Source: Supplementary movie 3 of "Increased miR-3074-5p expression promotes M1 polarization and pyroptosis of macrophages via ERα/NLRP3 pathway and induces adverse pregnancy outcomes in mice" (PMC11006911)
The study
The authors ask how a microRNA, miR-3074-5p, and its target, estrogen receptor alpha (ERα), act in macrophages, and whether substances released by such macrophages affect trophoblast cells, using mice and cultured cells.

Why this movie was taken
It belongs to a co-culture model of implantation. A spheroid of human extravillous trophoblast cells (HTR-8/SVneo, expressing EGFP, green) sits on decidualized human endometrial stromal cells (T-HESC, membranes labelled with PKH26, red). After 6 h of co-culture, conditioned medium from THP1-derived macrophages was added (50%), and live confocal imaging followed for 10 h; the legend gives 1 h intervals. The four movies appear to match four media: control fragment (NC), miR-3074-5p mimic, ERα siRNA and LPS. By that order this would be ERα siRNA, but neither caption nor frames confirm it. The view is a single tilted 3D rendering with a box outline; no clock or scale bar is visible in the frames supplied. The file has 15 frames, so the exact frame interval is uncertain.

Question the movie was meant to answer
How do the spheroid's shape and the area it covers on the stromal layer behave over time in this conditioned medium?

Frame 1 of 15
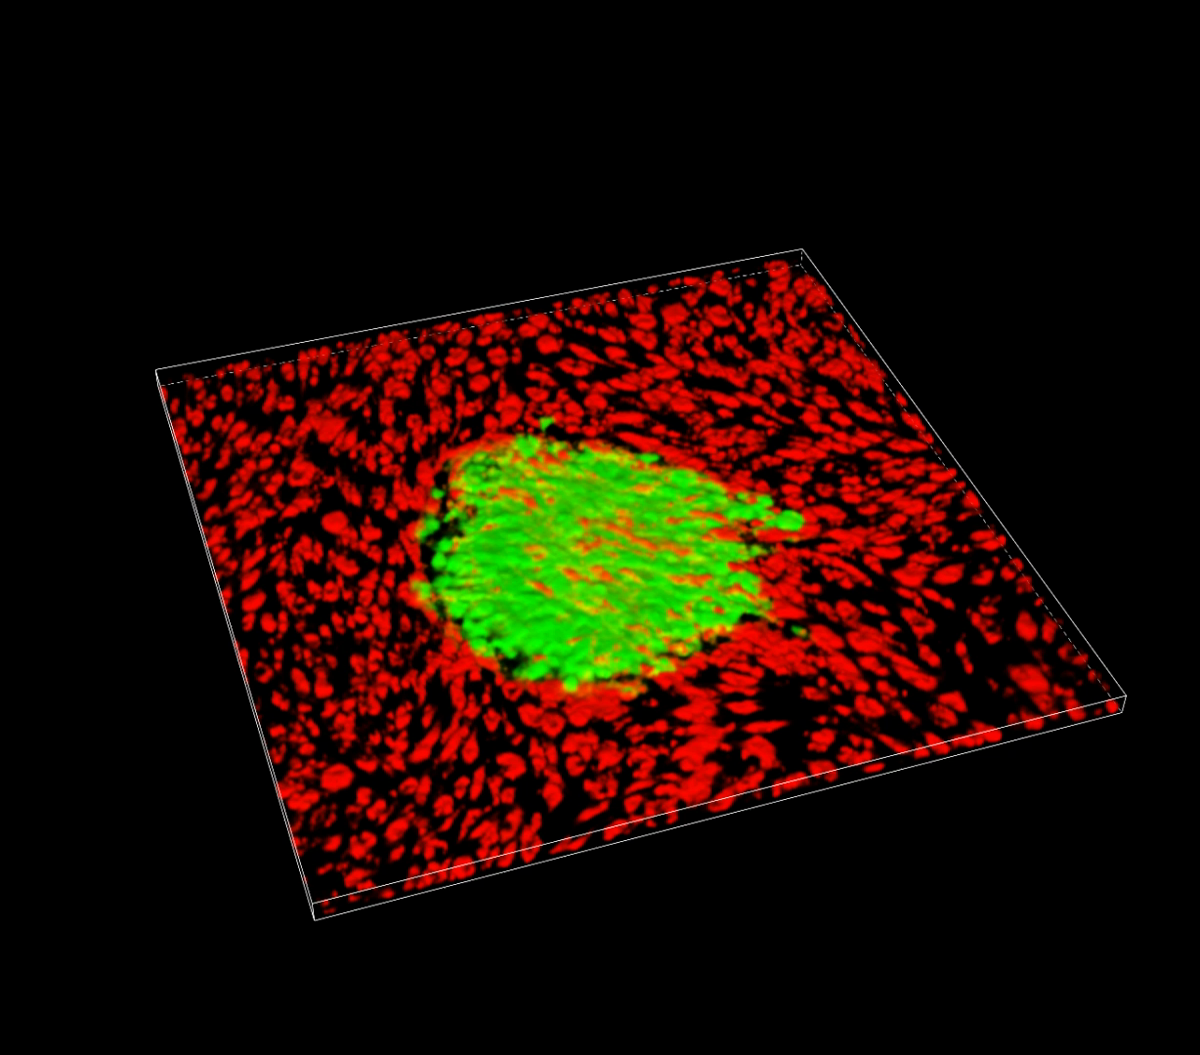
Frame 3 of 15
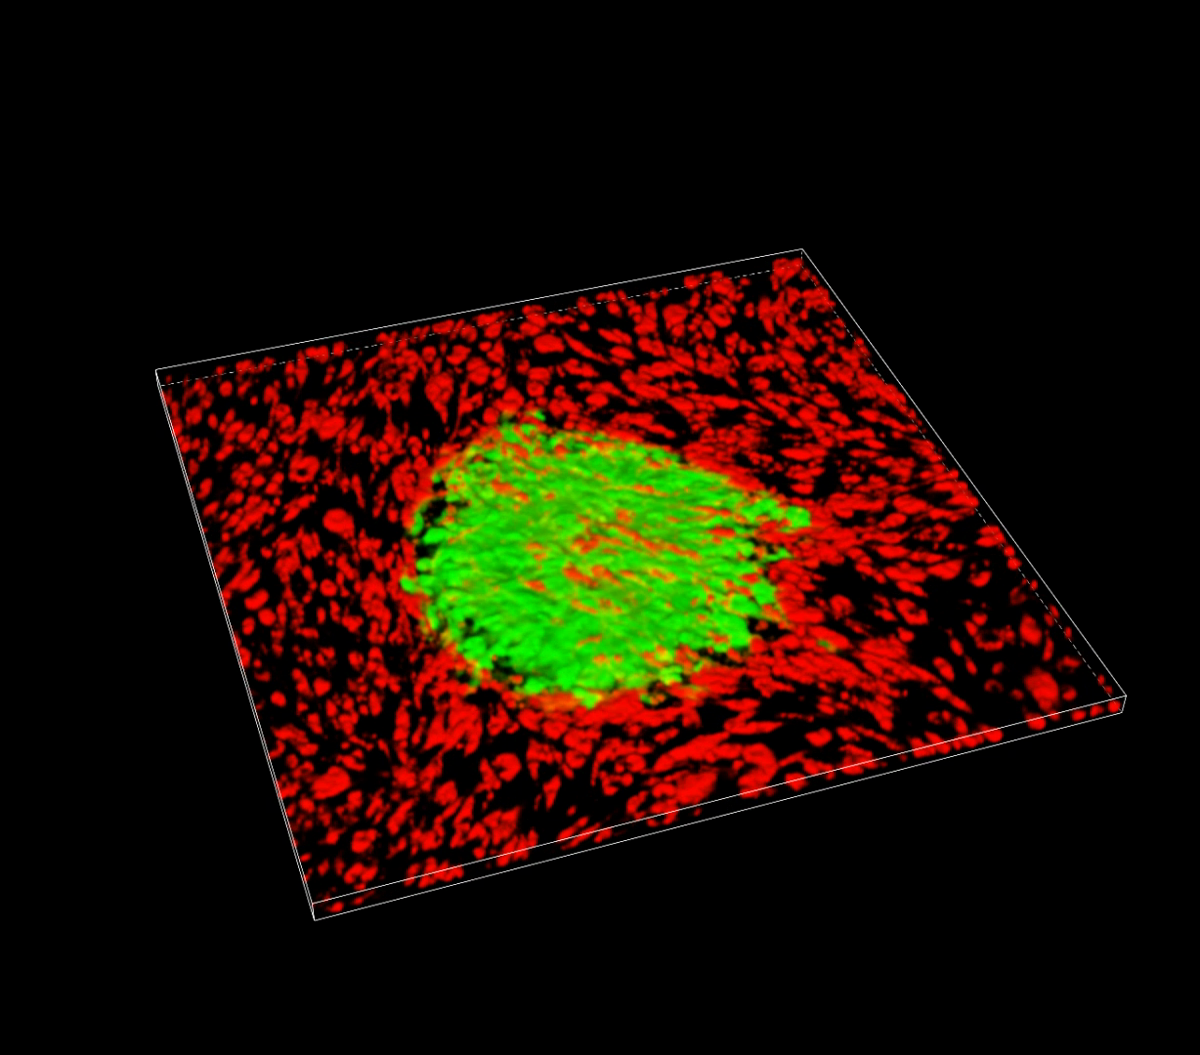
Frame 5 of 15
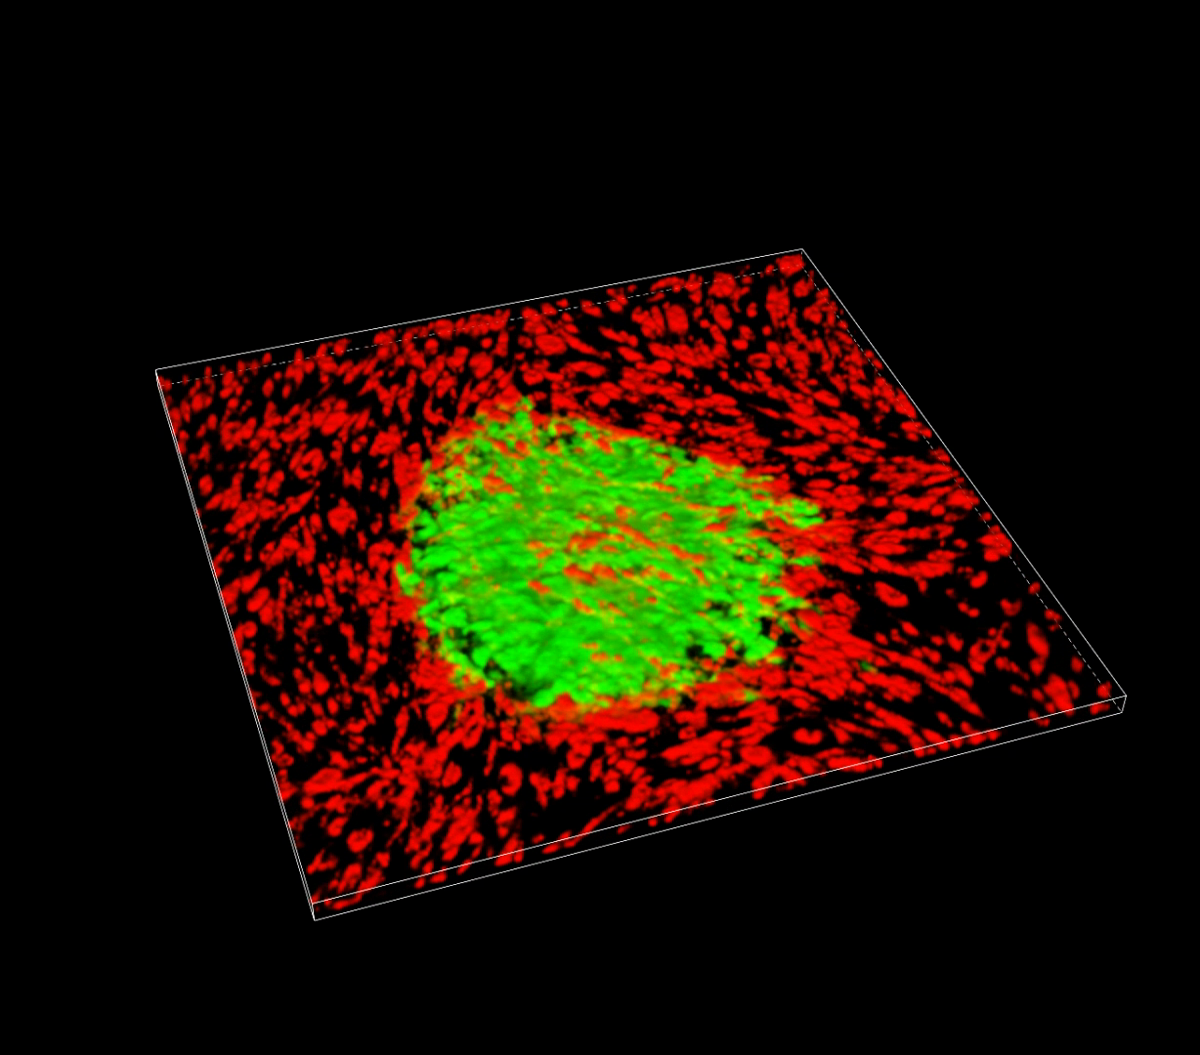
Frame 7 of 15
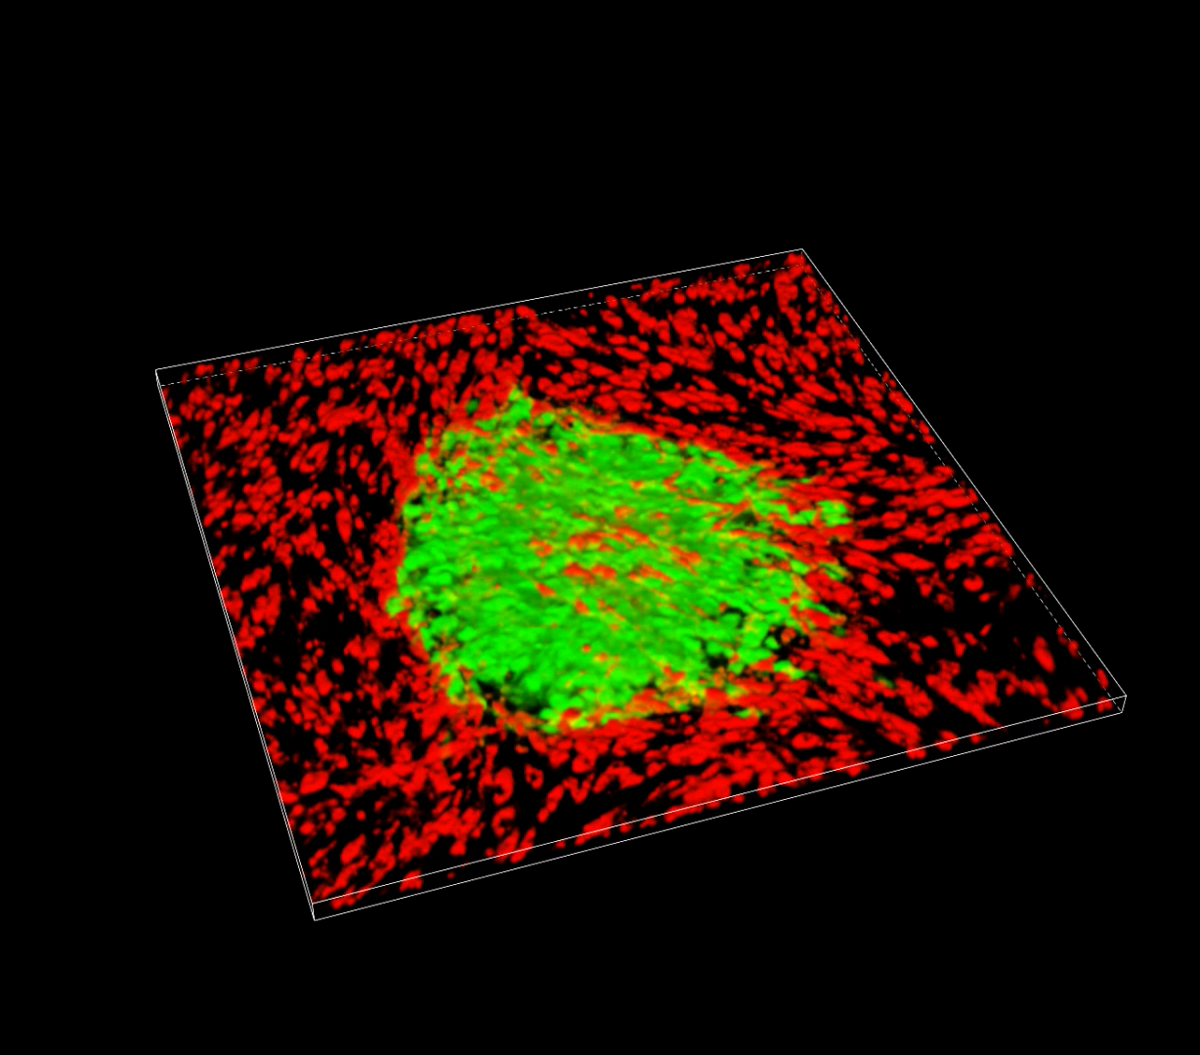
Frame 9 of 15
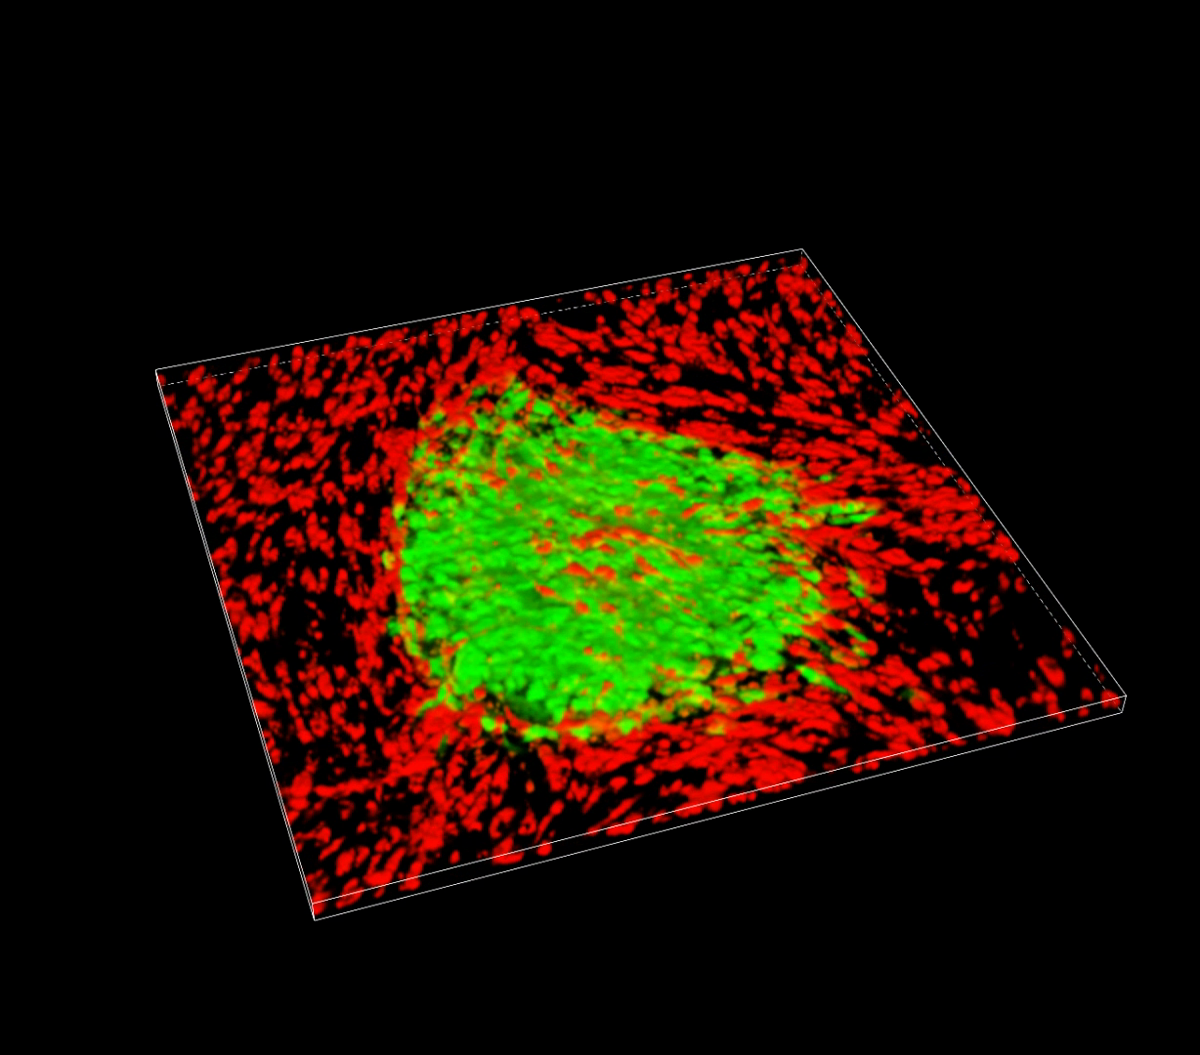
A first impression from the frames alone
Stromal cells stream outward before trophoblasts project into the same sector. Frames: stromal cells at the leading flank fan outward from the first frames, and slender EGFP trophoblasts appear between them only by about frames 7-9. Beside the opposite flank, stromal cells barely move and trophoblast advance is weakest. Known: stromal motility has been proposed to assist trophoblast invasion. Inference: the stroma may help set where the front advances by towing, track-laying or making room. The order of events fits stromal guidance, but the sheet was already spreading, so pushing by trophoblasts is not excluded.

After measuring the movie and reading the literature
Trophoblasts advance where stromal cells already point outward
Uterine stromal cells do stream outward where a trophoblast clump spreads fastest, but they were not shown to move first; in three of four films, the clump spread farthest where stromal cells already pointed outward when filming began.

An implanting trophoblast spheroid spreads over decidualized stromal cells. The first reader saw stroma streaming outward at one flank before trophoblasts entered, and proposed stromal guidance. The timing does not hold up, and no test of cause was possible: these are four films, one spheroid per medium, begun after 6 h of contact.

The stream is real. After the view was flattened and jitter removed, stroma ahead of the lower-right front moves outward at 9 to 12 px per frame, while stroma beside the upper-left flank hardly moves; the front is fastest and slowest near those places. Outflow and advance match by sector in three of four movies, not in movie 2. One sector of the main movie (22 deg) also disagrees.

The order is shown in none of four. The leading edge already advances at 11 px per frame at the start. Raising the green reveals fine processes and one detached green body ahead of the edge in frame 1, which then travels at least about as fast as the stroma near it. Lagged correlations are flat. Early outflow has only a slight advantage as predictor after partialling. Early stromal speed peaks at the front and fades with distance, and cells are packed at the rim, as pushing would give. Against simple pushing, in the leading sector stroma outran the edge in frames 5-10, and late in the film the fast zone is broad. Mutual dragging remains possible.

Another stromal feature predicts better. Where stromal cells point radially in frame 1, the front goes farther: rho 0.83, 0.64, 0.66 and 0.35, beyond rotation chance in three of four, and 0.02 when movies are mismatched. It survives correction for image stretch at reduced strength. In the same three movies it stays positive after allowing for early advance, bulge and outflow, though those partials carry no p values. It was found post hoc among several variants, and bulge and early advance also correlate with alignment, so the spreading may have combed the stroma. Steering by stromal order is inferred.

The source paper measures only green area. Stromal help to trophoblast outgrowth, with the fibroblast-led analogy, is already proposed; spheroids parting a monolayer are known elsewhere. What is left as new is the sector-wise link between stromal orientation and advance, with the caveat that two key papers could not be read. The deciding test is to film from first contact on pre-aligned stroma, with and without stromal contractility.

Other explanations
1. Trophoblasts push the stroma. For: early stromal speed peaks at the edge and decays with distance in the fastest sectors of 4 of 4 movies; stroma is packed at 0-60 px in main frame 1 (cover 0.66-0.69 against 0.32-0.43 beyond 80 px). Against: late in main the speed is flat to about 75 px; at 52 deg in frames 5-10 stroma outran the edge; movie 2 shows no sector match. No force was measured. Probability as main cause of the outflow 0.45; compatible with the best explanation.
2. Stroma leads by towing or laying tracks (first reader). For: slightly higher partialled prediction from early outflow (0.22 against 0.09), stroma outrunning the edge at 52 deg in mid film, late widening of the fast zone. Against: stroma-first timing in 0 of 4 movies; green processes and a green body already ahead in frame 1. Probability 0.18.
3. Stroma flows by itself around sheet gaps and makes room. A gap enlarges at lower right. Frame-1 red density does not consistently predict advance (0.26, 0.24, -0.23, -0.23). Probability 0.12.
4. Artefact of drift, perspective or image stretch. Jitter up to 4 px/frame in main; flow results hold with two drift corrections, alignment survives whitening but is reduced. PIV windows (64 px) starting 25 px from the edge can include some red under the sheet. Probability 0.07.

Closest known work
Nearest opened: PMC3549986 (passages). Decidualized stromal cells migrate toward trophoblast factors; Discussion says stromal motility was mandatory for blastocyst outgrowth (citing Grewal et al.) and proposes that stroma makes tracks for trophoblast like fibroblast-led tumour invasion. Same: stroma assists. Left as new: sector map of stromal orientation and flow against trophoblast advance.
PMC2562412 and PMC2888964 (Grewal 2008, 2010): tried, not in the open collection; known only as cited in PMC3549986. Could not check whether they map direction.
PMC3405140 (passages): stroma migrates toward trophoblast spheroids in a cell-free zone and seems to speed up when shed trophoblasts arrive. Opposite direction of movement.
PMC12110144 (passages): endometriosis and ovarian cancer spheroids push a mesothelial monolayer apart. Same kind of displacement, other cells.
PMC5394287 (not opened; search opening only): contact guidance of carcinoma cells on aligned matrix. Same principle, no stromal layer.

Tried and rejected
Stromal lead by lag correlation (flat in 4 of 4). Early red density or gaps as predictor (signs inconsistent). Initial bulge alone (rho 0.31, 0.40, 0.41, -0.22; pooled p 0.08): weaker, not excluded as contributor. Image stretch as the cause of the alignment result (whitening and two-fold removal leave it). Automated detection of detached green bodies also counted pieces of the ragged edge, so only one hand-followed body is used. Small-window tracking of stromal cells was noisy (IQR spanning zero in several frames) and is not relied on.

